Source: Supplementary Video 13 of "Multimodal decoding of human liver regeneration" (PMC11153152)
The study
The authors profile human livers after acute liver failure and mouse livers injured with acetaminophen (APAP), which kills hepatocytes around the central veins, and ask how the tissue is repaired.

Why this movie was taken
It is one of several close-up intravital two-photon movies of hepatocytes next to the necrotic area in an anaesthetised mouse, filmed between 36 and 42 h after APAP. Hepatocytes express cytoplasmic tdTomato (red; Hep;tdTomato reporter, switched on by AAV8.TBG.Cre); cells without tdTomato are not labelled. Single panel; the label "Necrotic region" is at upper left, and white arrowheads were added by the authors to point out hepatocytes of interest. The methods give z-stacks of 40-50 µm every 10 min for 6 h; whether this close-up shows every time point, or a single plane or a projection, is not stated. A clock is printed at lower right; it reads zero in both the first and last frames supplied, so the clip may repeat. Scale bar 5 µm.

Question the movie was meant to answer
What do hepatocytes bordering the necrotic area do over time, in shape, edges and position?

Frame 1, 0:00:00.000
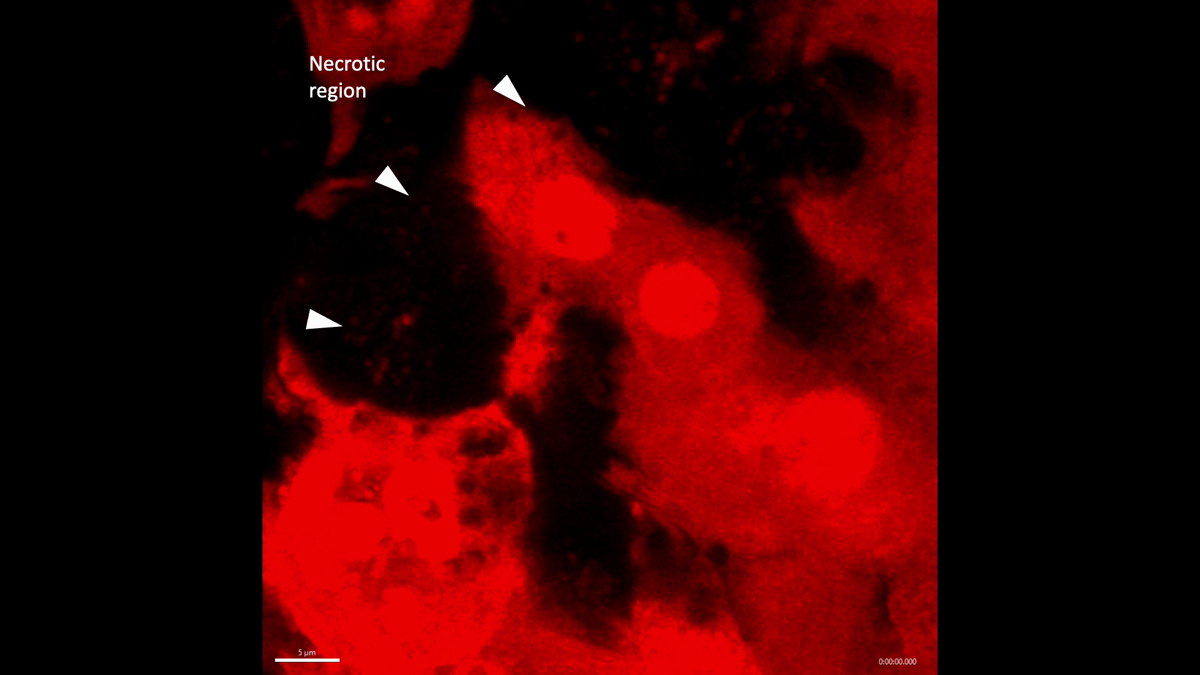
Hepatocytes normally sit in plates as polygonal, tightly joined epithelial cells, with sinusoids running alongside. They also metabolise drugs: cells around the central vein convert APAP to a toxic product that kills them, leaving a necrotic patch edged by survivors. Repair must replace lost cells and restore tissue continuity. This movie, filmed 36-42 h after APAP, asks whether border hepatocytes also change shape, extend their edges or move into the damage.

tdTomato reports hepatocyte cytoplasm, and it also fills the nuclei, seen as bright discs about 6-8 µm across. The border is already irregular. One hepatocyte region tapers to a blunt tip beside the necrotic area, with a nucleus close behind; a second nucleus further back could make this a binucleate cell, though no clear boundary settles it. The brighter neighbour holds dark inclusions, possibly vacuoles or lipid droplets, and curves around a rounded, nearly unlabelled space about 16 µm wide. That space is roughly hepatocyte-sized and faintly speckled, so it is probably the remains of a dead cell, though unlabelled living cells would also look dark. The narrow dark channel between the hepatocytes may be a sinusoid. The tapered shape suggests polarisation toward the wound, but one frame cannot show movement.

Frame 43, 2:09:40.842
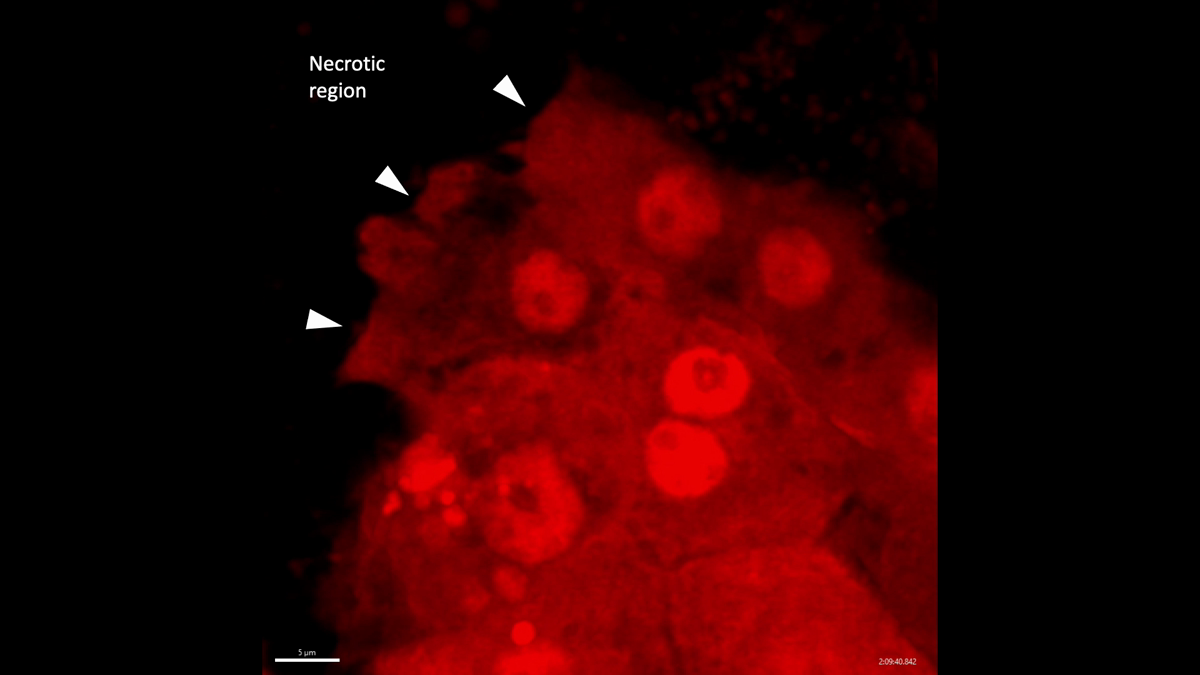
The border hepatocytes now form an almost continuous sheet whose free edge carries pointed corners and broad lobes, resembling the lamella-like leading edges of migrating epithelia. Labelled lobes are inside the rounded space by about 40 minutes; a nucleus is partly in view behind them at 1:00 and whole at 1:10, when cytoplasm covers more than half of the gap. The lobes then reshape modestly while the overall edge holds, probably through actin-driven protrusion, though actin is unlabelled.

Much of the filling is probably not wound closure. Two more nuclei appear where the dark channel lay, within about 10-20 minutes, which is too fast for hepatocytes to crawl in. Debris in the necrotic area, which cannot migrate, also changes its pattern until about 1:10 and keeps it afterwards, so the focal plane probably moved into underlying or overlying cells. The tapered hepatocyte and its nuclei shift together, and its tip stays about 13-14 µm from the nearest nucleus, so it has broadened without clearly advancing. The round space could still be a dead cell, if the living hepatocyte lies beneath or above it.

In the lower hepatocyte, a bright mass beside the nucleus shrinks into smaller bodies, possibly engulfed debris or reporter-rich lysosomes being broken down.

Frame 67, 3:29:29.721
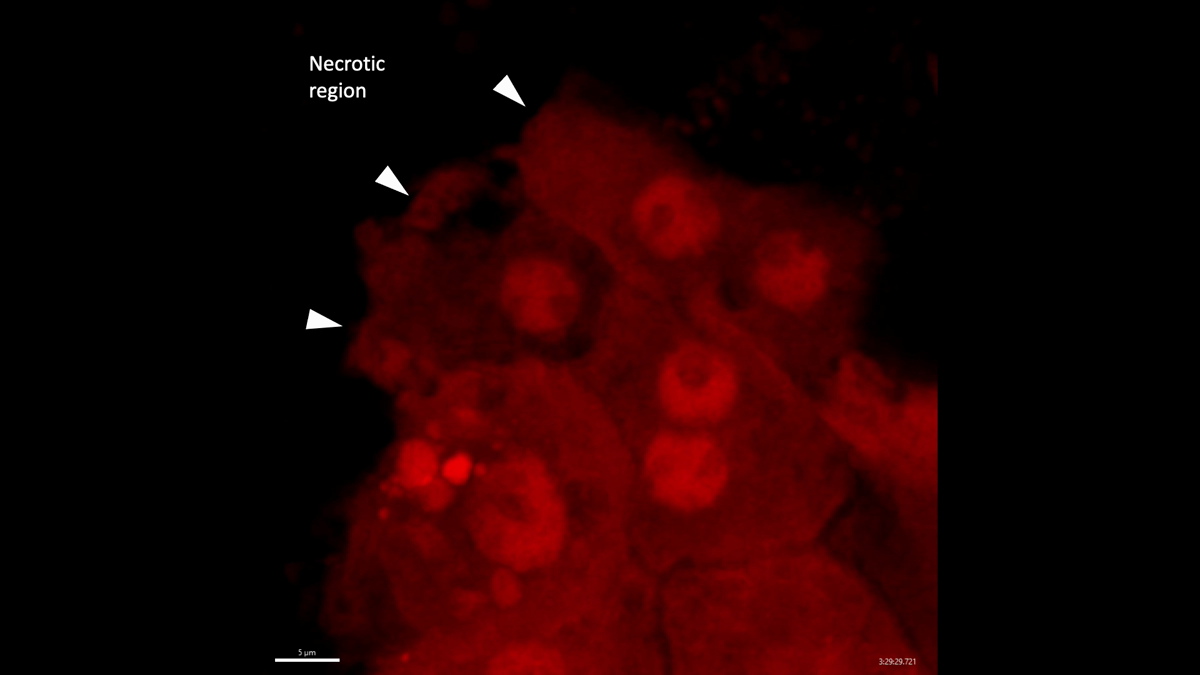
The border hepatocytes keep remodelling their free edges but gain no ground, so this looks like protrusion and retraction in balance. The paired lobes flatten into a smoother margin, the lowest pointed corner blunts, and the tapered cell's tip thins. Between the tapered cell and its neighbour, a thin arched lobe borders an enlarging dark gap that becomes as dark as the necrotic area; this is probably a membrane ruffle over unfilled space, though a vacuole is possible. Nuclei shift only about a micrometre, mostly together, so the cell bodies are not migrating.

The tapered hepatocyte's opposite flank stays in place to within about half a micrometre. Clearer boundaries enclose the central pair of nuclei, supporting a binucleate cell.

The main event in the lower hepatocyte is the separation of a round body, about 2 µm wide, from the bright mass between 2:10 and 2:40; it then stays beside the larger, 3 µm remainder. Material that divides and stays bright is not being broken down quickly, and red fluorescent proteins can survive and accumulate in lysosomes (PMC9385206). The field-wide dimming is probably bleaching or depth change, not reporter loss.

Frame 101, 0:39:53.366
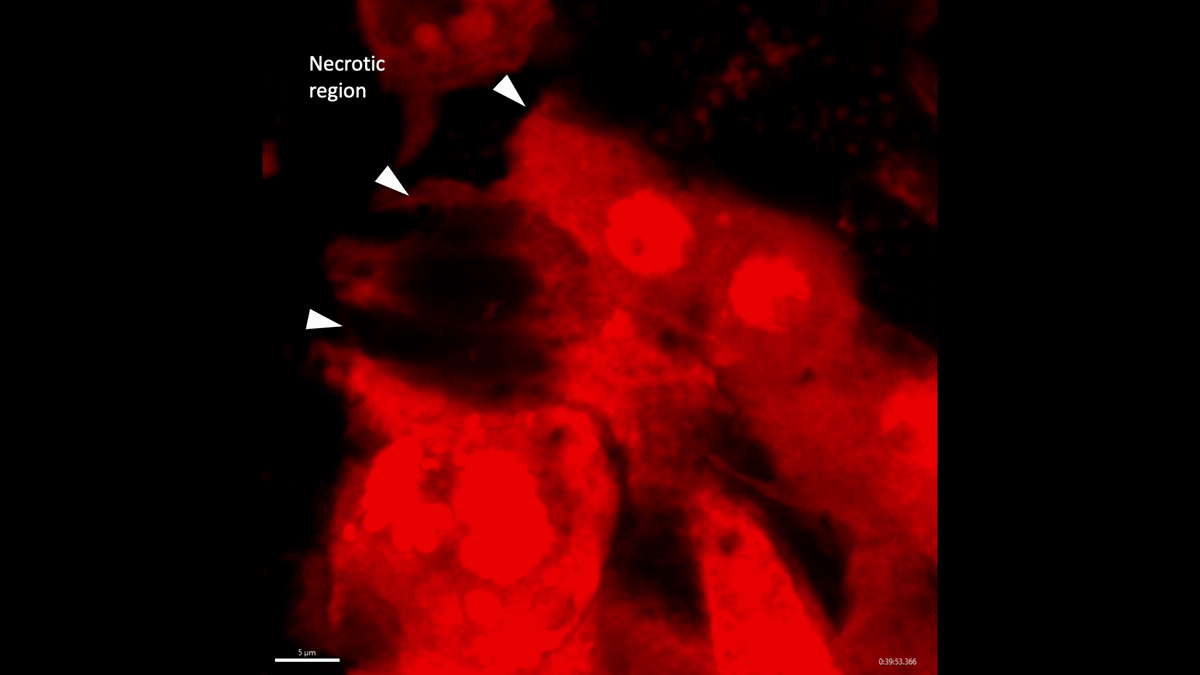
The border hepatocytes show no net advance in the last part of the recording (3:29 to 4:39): nuclei shift by only about a micrometre. The dark gap under the arched lobe largely fills with dim cytoplasm by about 4 h, which fits a ruffle settling back more than a stable vacuole. From about 4:19 the edge cell's front instead draws back at one point, leaving a notch about 4 µm deep by 4:39. The two bright bodies in the lower hepatocyte persist, so they are not being digested quickly.

The clip then restarts, so the bright tissue at 0:39:53 is the earlier state, not regrowth. Cytoplasm appears in the round space diffusely, from several sides, including a lobe on the far, necrotic side, while the dark channel fills too. A hepatocyte above or below, shifting into the imaged plane, therefore explains much of the filling.

In the necrotic area, a labelled body with a tail holds two bright spots about 2.5-3.5 µm wide, too small for normal hepatocyte nuclei; it is possibly a dying hepatocyte with condensed contents or a phagocyte carrying tdTomato.

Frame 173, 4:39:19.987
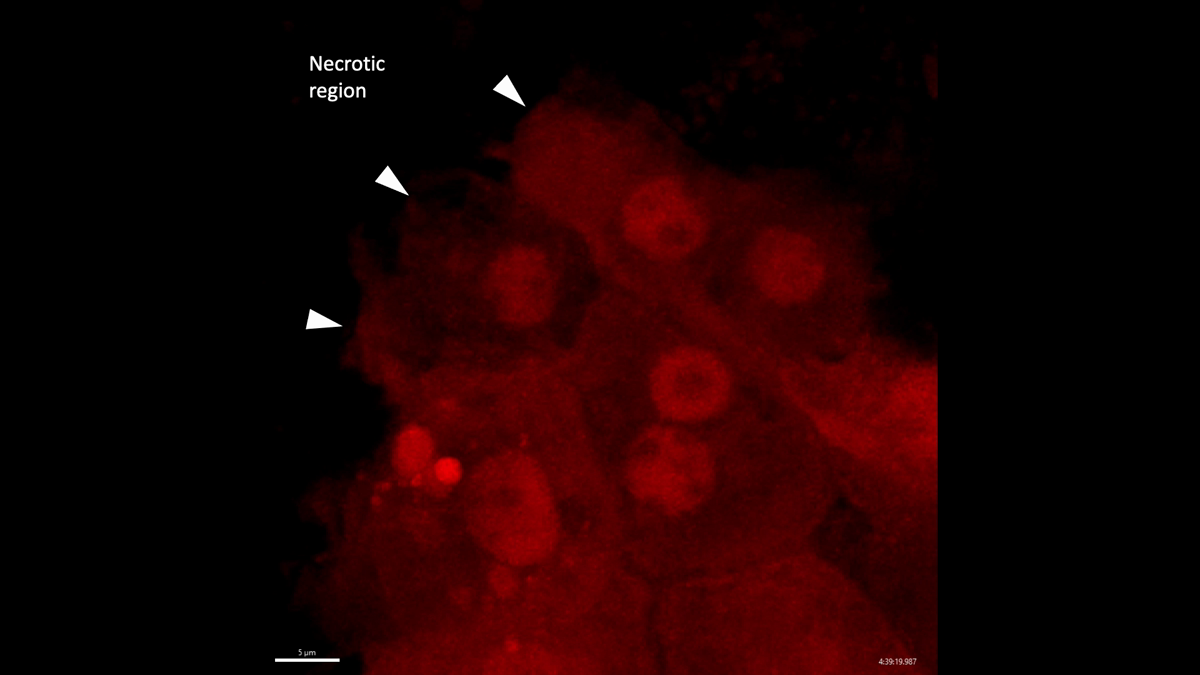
This second pass over the same hours separates an early change in imaged position from slow edge remodelling. Cytoplasm already lines the round space at 0:40; between 0:50 and 1:10 three nuclei come into view, the sinusoid-like channel is replaced by cytoplasm, and the narrow hepatocyte wedge broadens. Debris in the necrotic area shifts alongside and changes its pattern until about 1:10, then keeps it for hours, so a change in depth explains most of this.

The tailed body behaves differently. Its cytoplasmic tdTomato falls to background between 0:40 and 0:50, while neighbouring hepatocytes keep theirs and two dim spots remain where its bright inclusions lay. A dying cell whose membrane gave way is the likeliest reading: in a wide-field recording of the same injury, hepatocyte cytoplasm fades while nuclei stay visible. Loss from focus is not excluded.

From 1:20 the border hepatocytes stay joined and their edge holds until after 4:00, when a notch opens in the edge cell's front, about 4 µm deep by 4:39. Its nucleus moves roughly 1 µm toward the necrosis, mostly after 3:20, and becomes less round, too little to call migration. The tapered cell keeps a thin, filopodium-like spike from about 2:00, probably actin-supported.

In the lower hepatocyte, a round body about 2 µm wide splits from the bright mass between 2:10 and 2:40; its origin remains unclear.

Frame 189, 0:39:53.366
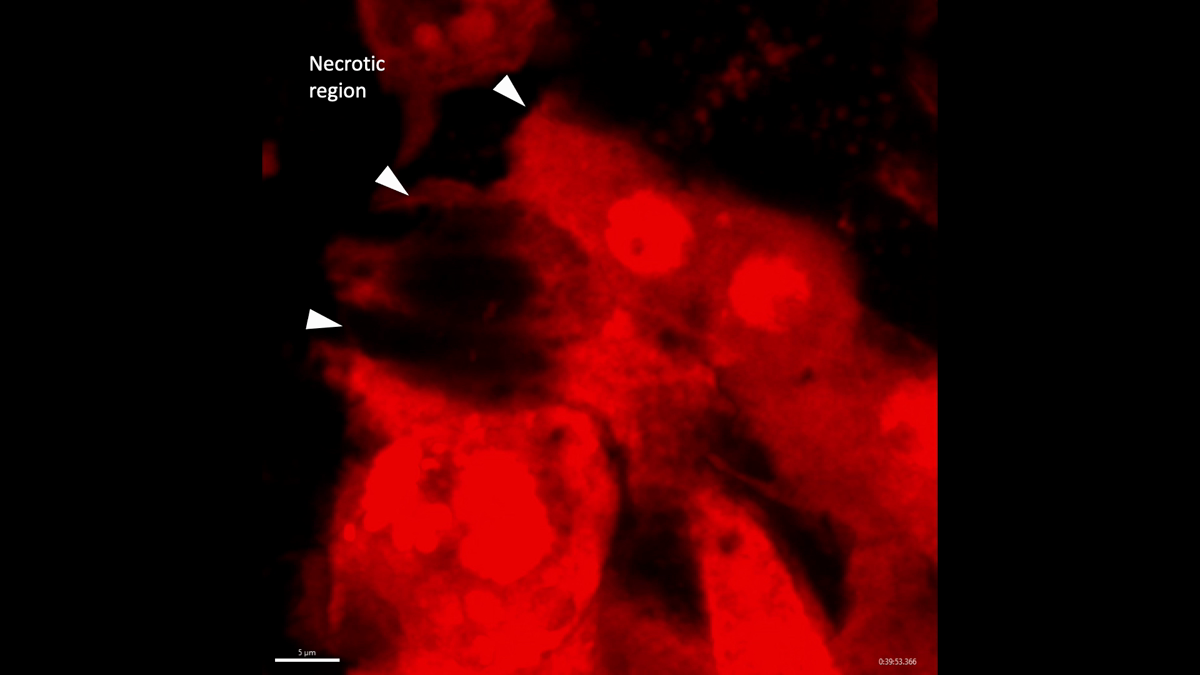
The clip has restarted, so this third pass returns to the early border, where hepatocytes hold their contacts while the tissue moves as a whole. In the first 10 minutes the tapered hepatocyte, its neighbours, the tailed body and the necrotic debris all shift together by about 4-5 µm. Because dead debris moves with the living cells, passive tissue drift, not migration, explains this: the tapered tip stays about 13 µm from its nearest nucleus, and that cell's two nuclei keep their spacing.

The local changes are staggered. The hepatocyte wedge appears beside the channel by 0:10, whereas cytoplasm enters the round space and upper channel only between 0:20 and 0:40, closing in from the rim. This gradual filling fits progressive depth drift, though some real protrusion remains possible. Horizontal bands in the space at 0:40 may mean that breathing motion mixed nearby depths.

The lower hepatocyte's dark inclusions become less evident as its nucleus stands out, probably also through refocusing rather than lipid or vacuole clearance.

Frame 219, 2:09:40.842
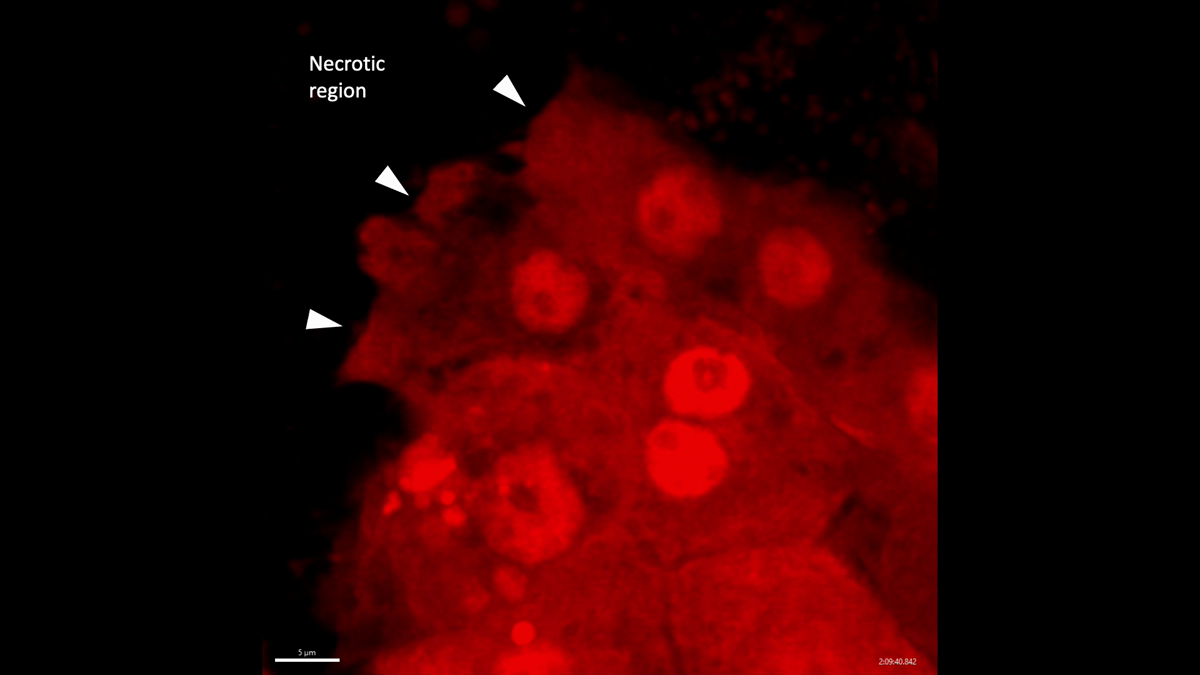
The border hepatocytes come to look like a joined sheet here, but most of that change is a shift in imaged position rather than wound closure. From 0:40 the tapered tip and the older nuclei slide together by about 3 µm, the largest step, about 2 µm, falling between 1:00 and 1:10. Necrotic debris takes the same step, so the tissue moved passively. Over the same half hour the dark hollow shrinks from its rim: the edge cell's nucleus emerges from behind it at 1:00 and is whole at 1:10, when nucleated cytoplasm also occupies the channel. A focal plane sinking through a hollow onto a cell beneath it would look like this.

After 1:20, with nuclei shifting only slowly and together, a dark cleft resolves by 2:00 between the edge cell and the lower hepatocyte. The lobed margin therefore probably belongs to a separate hepatocyte with its own nucleus, not to an extension of the lower cell. Beside the tapered cell, a thin arched edge broadens into a lobe by 2:10, more convincing local protrusion without body advance.

Dark nucleoli emerge as nuclear signal dims. The bright mass's side arm separates into small bodies, suggesting clustered vesicles, though lost saturation contributes.

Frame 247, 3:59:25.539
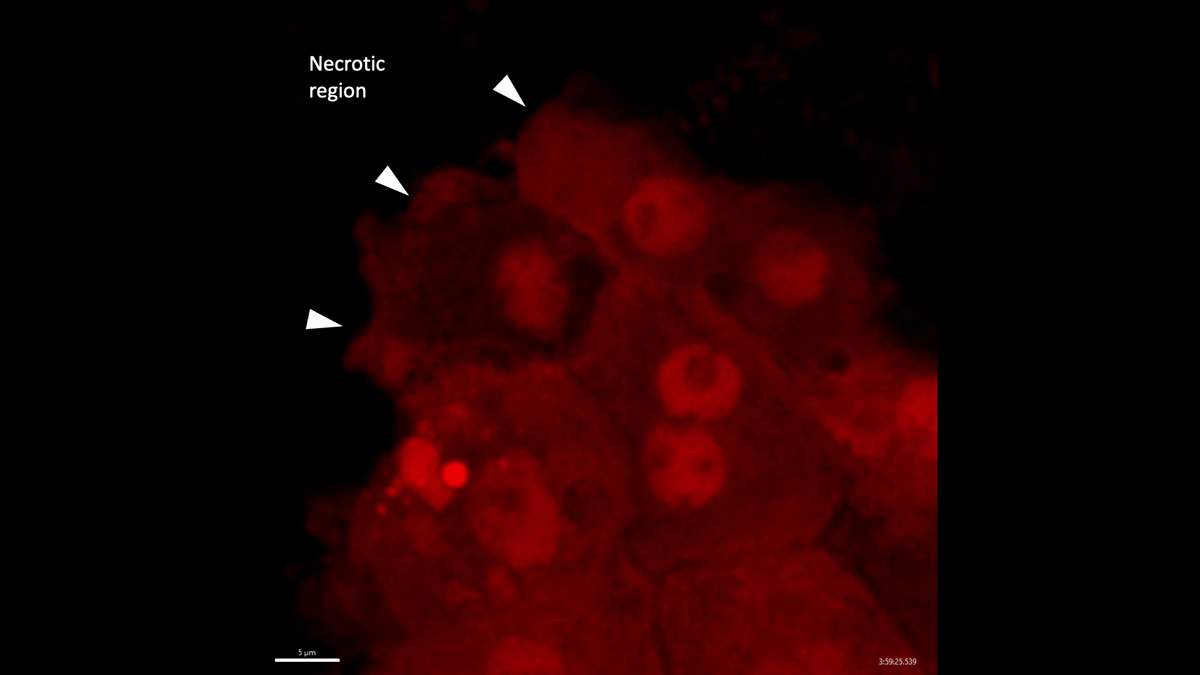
The edge hepatocyte repositions its nucleus while its front remodels without advancing. Between 2:10 and 3:59 the nucleus moves about 1 µm toward the necrotic area relative to the cells behind, mostly after 3:10, and turns from round to clearly oval. The band of cytoplasm left behind it widens into a dim crescent by 3:59. That crescent is only about a fifth dimmer than the cell's own cytoplasm, nowhere near as dark as an open gap, so it is probably thin rear cytoplasm; the cell has not detached from its neighbours.

At the free edge, lobes flatten and the lowest corner blunts by 2:50. The gap beneath the arched lobe widens to complete darkness by about 3:00, then fills between 3:39 and 3:59, again fitting a ruffle cycle.

In the lower hepatocyte, a dark round inclusion beside the nucleus stays about a third dimmer than its surroundings throughout, possibly a vacuole or lipid droplet. A rounded bright body about 2 µm wide separates from the bright mass between 2:10 and 2:40 and persists, arguing against rapid degradation.

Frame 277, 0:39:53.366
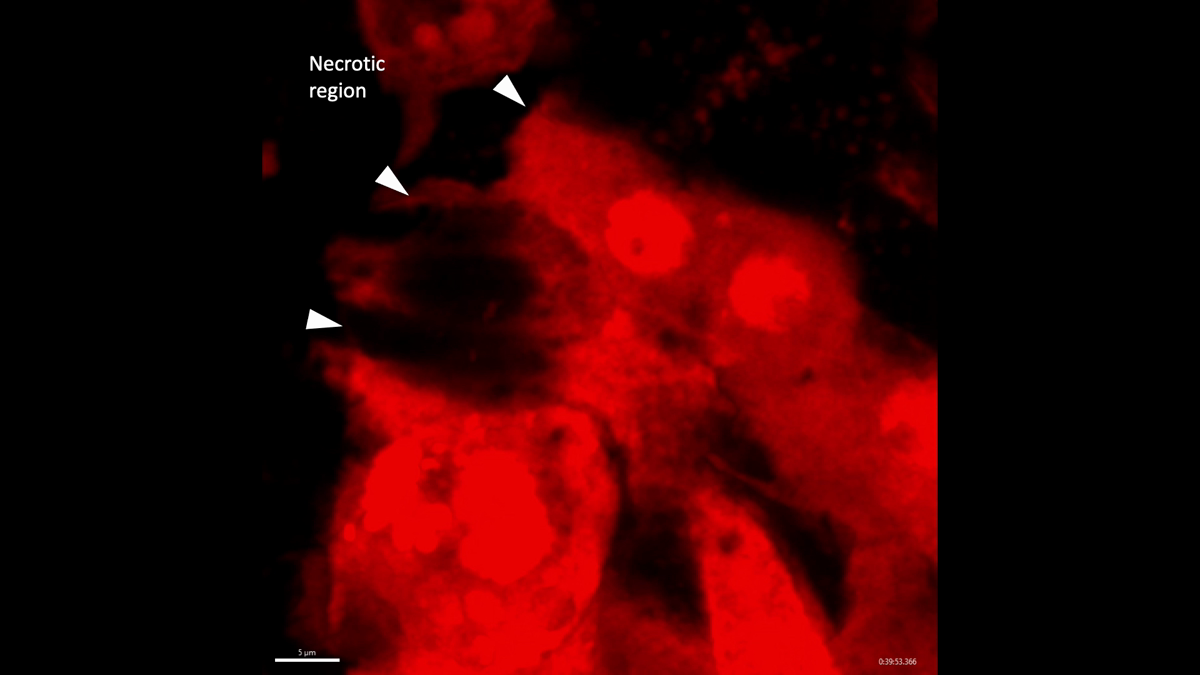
The edge hepatocyte ends the recording (3:59-4:39) without migrating: its nucleus keeps its place among its neighbours, but its margin loses ground at one point. From about 4:19 a notch opens between two parts of its front, about 4 µm deep by 4:39, and the lobe beside the tapered cell becomes thin and dim. Retraction of these protrusions is the simplest reading, since the necrotic debris stays in focus. The crescent-shaped dim band behind the nucleus persists to 4:39, still containing labelled cytoplasm, so the cell stays attached at its rear.

In the lower hepatocyte, the round bright body and its larger oval companion stay side by side throughout, arguing for a stable storage or lysosome-like compartment.

After the restart, that hepatocyte already cups the round space at 0:00, with a pointed process at its necrotic-side corner, so this shape precedes the apparent filling. At 0:20 a dark pocket between its bright masses holds a labelled body about 1 µm wide. Possibly this is a phagosome or autophagic vacuole, but no marker tests that.

